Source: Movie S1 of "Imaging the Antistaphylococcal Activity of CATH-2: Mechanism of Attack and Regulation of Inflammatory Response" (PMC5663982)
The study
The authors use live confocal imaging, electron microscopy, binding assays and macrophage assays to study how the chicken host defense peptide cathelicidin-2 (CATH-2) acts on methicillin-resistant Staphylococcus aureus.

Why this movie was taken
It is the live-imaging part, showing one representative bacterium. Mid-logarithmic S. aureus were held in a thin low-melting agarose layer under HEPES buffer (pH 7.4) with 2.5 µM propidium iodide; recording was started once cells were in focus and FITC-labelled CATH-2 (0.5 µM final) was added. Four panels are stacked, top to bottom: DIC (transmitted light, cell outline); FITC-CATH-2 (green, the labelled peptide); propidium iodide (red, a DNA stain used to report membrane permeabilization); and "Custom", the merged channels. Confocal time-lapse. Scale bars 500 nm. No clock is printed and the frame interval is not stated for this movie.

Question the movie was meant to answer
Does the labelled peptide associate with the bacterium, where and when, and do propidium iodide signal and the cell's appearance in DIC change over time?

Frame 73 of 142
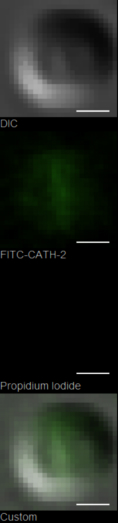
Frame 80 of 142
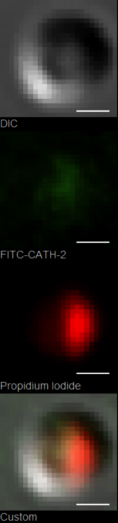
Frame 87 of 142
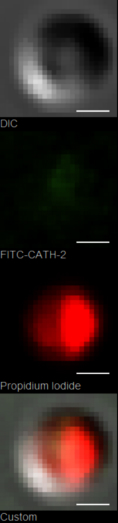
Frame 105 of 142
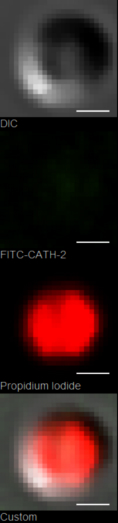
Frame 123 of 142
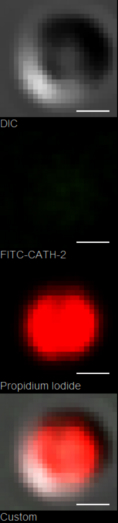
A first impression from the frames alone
Sister compartments of one dividing coccus lose dye exclusion at very different rates. Seen: propidium iodide fills one half steeply while the other fills over more than 25 frames, with a sharp step at midcell. The step lies almost exactly where the FITC-CATH-2 band lay, which independently supports a closed or nearly closed septum. Both halves share the same age, genotype and surroundings, so the difference suggests that lesion formation or growth is locally stochastic, or that the daughters' envelopes differ. Slow leakage through the septum remains possible.

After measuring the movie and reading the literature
Two halves of one bacterium stain unequally fast
In one dividing Staphylococcus attacked by a labelled peptide, both halves shrink in the same 8-second frame and begin to take up dye within about one frame of each other, but one half fills in under a minute and the other takes over three minutes; the source paper already plots both curves.

The unequal filling is real in this cell. Propidium iodide appears at frame 77 in the right half, which passes 90% of its display plateau by frame 82; the left does so at frame 103. At about 8.1 s per frame that is roughly 40 s against 200 s. The right half clips from frame 81, so the 4.6-fold slope ratio is a minimum. The step lies at the peptide band, and blur does not account for the left-half signal. The strong form occurs in 1 of 2 banded cocci; the other, in Movie S2, is only mildly uneven.

What is untested comes first: no marker shows whether the septum was closed. I had read the left half as filling from septum to pole. Restricted to unclipped pixels, the near/far ratio does fall, but a display black level with uniform filling explains much of that. The gradient is therefore inconclusive.

The timing is firmer. Both halves make about 87% of their transmitted-light change in one frame, and the left edge moves inward by about 50 nm and stays. Same-frame collapse holds in 2 of 2 banded cocci. In 0 of 2 visibly separated pairs do the sisters collapse together: frames 59 and 108-114 in one, only one member in the other. One measurement cuts against this: a bystander sister's image also changes when its neighbour collapses. That change is mostly 4-9 at its far rim, against 13-17 at the far-left rim here, so spillover is an insufficient explanation.

I prefer one breach nearer the right half, with dye delayed on its way through an incomplete septum (about 0.5). A closed septum with one coupled event and a smaller left leak is nearly as good (about 0.35). Independent stochastic lesions, the first reader's reading, are unlikely for this cell, though four septate cells or pairs are few. Bleaching cytoplasmic fluorescent protein in one half would decide.

The source paper already plots the phenomenon. Fig 2B gives a left and a right curve for this very cell, both starting near 615 s, one steep and one slow. The text notes simultaneous shrinkage and permeabilization but, in the passages read, not the difference. The same group earlier measured both parts of a dividing E. coli. Eight searches gave nothing closer. Only the pairing of same-frame shrinkage with unequal filling is left, as an uninterpreted detail of a published figure.

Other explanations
(a) Closed septum, one coupled event (for example at the septal rim) opening both membranes in the same frame, with a smaller leak on the left: about 0.35. It fits the synchrony, the sharp step and an approximately uniform left fill; present data do not separate it from the best explanation. (b) Independent stochastic lesions in closed compartments, the first reader's reading: about 0.08; same-frame collapse in 2 of 2 banded cocci against 0 of 2 separated pairs speaks against it, with tiny numbers. (c) Optics, clipping or unequal DNA alone: about 0.07; asymmetry precedes clipping and survives blur subtraction, but clipped plateaus cannot show equal DNA.

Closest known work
PMC5663982 (opened): nearest; same cell, same two curves. Left over: only the same-frame shrinkage of both halves set beside the unequal dye curves, and its comparison with separated pairs. PMC5021996 (opened, passages; figure not seen): same group, E. coli, FITC and PI measured in both parts of a dividing bacterium; whether the halves differ is unchecked. PMC13628624 (opened, keyword passages): single-cell permeabilization in S. aureus and E. coli under photodynamic treatment; no sister-half comparison in the passages read. Barns and Weisshaar on LL-37 and B. subtilis, cited by the source, was not found and not read.

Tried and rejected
Blur alone: mirror subtraction leaves left signal. Repeated frames: none. Clipping as the cause: asymmetry is present at frames 77-80, before clipping. DIC spillover as the cause of left-half collapse: real in neighbours but smaller than in this cell's far-left rim. S2's lower-right cell as a repeat: same cell. My own earlier claim that left filling clearly runs from septum to pole: withdrawn as firm evidence after the black-level test. Correction: eight literature searches were run, not nine, and no number had been planned; no returned title or opening described unequal dye entry into halves of a dividing coccus.

